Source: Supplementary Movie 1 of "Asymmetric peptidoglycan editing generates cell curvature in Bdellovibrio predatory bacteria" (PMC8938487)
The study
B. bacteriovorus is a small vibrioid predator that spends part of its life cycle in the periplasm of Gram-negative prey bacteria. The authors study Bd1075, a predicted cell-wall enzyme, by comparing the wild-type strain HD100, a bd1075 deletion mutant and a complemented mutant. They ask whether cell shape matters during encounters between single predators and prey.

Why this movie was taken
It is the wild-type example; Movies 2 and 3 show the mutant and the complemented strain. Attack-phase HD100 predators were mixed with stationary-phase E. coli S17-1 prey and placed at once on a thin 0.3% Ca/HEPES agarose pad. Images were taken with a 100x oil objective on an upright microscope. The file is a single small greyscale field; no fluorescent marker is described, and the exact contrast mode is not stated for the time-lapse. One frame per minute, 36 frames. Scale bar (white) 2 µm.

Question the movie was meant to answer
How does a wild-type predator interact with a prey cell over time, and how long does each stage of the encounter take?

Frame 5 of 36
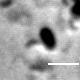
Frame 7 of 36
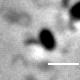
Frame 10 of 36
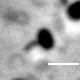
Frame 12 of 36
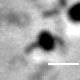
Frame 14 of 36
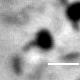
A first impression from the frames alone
Prey rounds slowly for about 20 minutes while the predator is still outside. Seen: the prey goes from a rod about 1.7 times as long as wide (frame 5) to about 1.4 (16), 1.2 (22) and 1.05 (29-30), and the predator's projection does not clearly shorten until frame 30. Known: E. coli rounding before entry has been reported, but on average only about two minutes before it (PMC3276566). Inference: wall-crosslink cutting may start early and act slowly across the whole prey from one attached pole. Caution: the prey is recorded as saturated black, so a rod tipping upright could look both shorter and wider because its optical path gets longer. My earlier argument that gained width excludes tilt is therefore weaker than stated.

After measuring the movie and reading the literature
Prey rounds slowly while its attacker stays outside
In two of three movies, each of a single E. coli cell, the rod-shaped prey gradually becomes nearly round over about 20-25 minutes while the predatory bacterium is still attached outside; in the third it becomes only a little rounder.

Missing first: no unattacked prey, z-stack or endopeptidase mutant is available, and the only neighbouring dark prey is clipped and visited by predators. The cause is therefore untested; the shape change is what was measured, in three cells.

Bdellovibrio attaches to a rod-shaped prey, waits about half an hour, squeezes into the periplasm and leaves a round bdelloplast. Two secreted endopeptidases that cut wall crosslinks are known to do the rounding. How early it starts is less often measured.

In this wild-type movie the prey's aspect ratio is 1.75 at frame 5, 1.39 at 10, 1.22 at 22 and 1.01 at 30; length falls by a quarter, width rises by more than a quarter, area hardly changes. The predator's protruding length stays at about 14-17 px in uncluttered frames to 28 and shortens at 30-32. About 90% of the fall between attachment and entry is done three minutes before entry, at three grey thresholds. A dip at frames 12-15 is probably defocus.

Across the movies, gradual pre-entry change is seen in 3 of 3 cells, near-round prey before entry in 2 of 3. The complemented cell goes from 2.21 to 1.14. The mutant-movie cell goes only from 1.71 to 1.45 and is entered while oval. Against the reading, a small fall occurs around or before attachment in all three, so some shrinkage on the pad is not excluded.

A rod tipping upright fails in the complemented movie but is only weakly excluded in the wild type: predicted width 14.0 px against 15.4-15.9, with the saturated core agreeing. After entry the wild-type prey lengthens again along its old axis, as tilt would predict, but stays shorter and wider than at the start. Stretching by the predator inside is possible, untested.

The paper draws a part-rounded prey with the predator outside (Fig. 2a) and shows it round at 'initiation of entry' (Supplementary Fig. 11). Supplementary Figs 9-10 plot only durations. The time course is not reported in the parts read.

The nearest measurement, PMC3276566, gives a mean lead of 2.3 min in 50 E. coli MG1655 cells, and 10.7 min, up to 26, in Acinetobacter. Early rounding is thus known in kind; three S17-1 cells differ from that average, perhaps through scoring by eye or strain.

Decisive test: aspect ratio against time before entry in the paper's 90 wild-type events, beside unattacked prey and predators lacking both endopeptidases.

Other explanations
1. Rod tipping upright (about 8%). A saturated-rod model fitted to early frames (frame 1 in main; 1, 6, 7 in complemented) and tilted: main, fully upright gives 14.0 px at grey 45 against 15.4-15.9 observed, but the saturated core agrees (12.8 against 12.7-13.3), so main alone excludes tilt only weakly. An earlier low-contrast setting reproduced main widths. Complemented: the tilt that matches length (60 deg) gives width 13.2 and core 11.4 against 15.5-16.1 and 12.4-12.9, so tilt fails. Not modelled for the mutant; halo ignored. For tilt: main prey re-lengthens after entry along its old axis; against: it does not regain old length or width.
2. Focus drift (about 2% for the trend; likely for dips at frames 4, 12-15, 20).
3. Segmentation picking up predators: explains spikes (main 2, 4; complemented 11) and possibly part of the early AR fall; not the shortening.
4. Shrinkage on the pad without attack (about 10%): no control. For: the mutant-movie AR falls 1.83 to 1.75 in frames 1-3, before a predator is visibly held, and the small early AR falls above. Against: width grows, and main length is flat until after attachment.
5. Extra predators touching the prey (main frames 8, 12, 13, 26, 27): contribution cannot be excluded.

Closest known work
Nearest: PMC3276566 (opened). Same predator, time-lapse. E. coli MG1655 rounding begins on average 2.3 min before invasion (N=50) and ends with entry; A. baumannii begins 10.7 min before on average, up to 26, and finishes before entry is complete. Same: rounding precedes entry, and long leads exist in another prey. Different: here one E. coli S17-1 cell per movie changes over ~20-25 min; they scored when rounding 'first becomes obvious' by eye. Left as new: only the measured time course in 3 E. coli cells.
PMC4686830 (opened): attached, non-entering delta-bd3460 predators still round prey; says rounding is immediate once invasion is instigated.
PMC10127604 (opened): S17-1, same microscope; shortening and rounding described as concurrent with invasion; no onset time in passages read.
PMC11003981 (opened): round dead prey without a predator inside.
Reviews PMC10225642, PMC10482364 (opened): the second places rounding after entry.

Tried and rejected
Focus as cause of the trend: rejected (accepted for frames 12-15 and 20). Threshold choice: rejected, trend present at grey 8, 45, 70 in 3 of 3. Tilt: weakly rejected in main, rejected in complemented, not modelled in mutant. 'Prey must be near round before entry': rejected by the mutant movie (AR about 1.45-1.5 at entry). Corner prey as unattacked control: tried, unusable. Mutant-versus-wild-type difference: not claimed, one larger prey attacked near a pole.

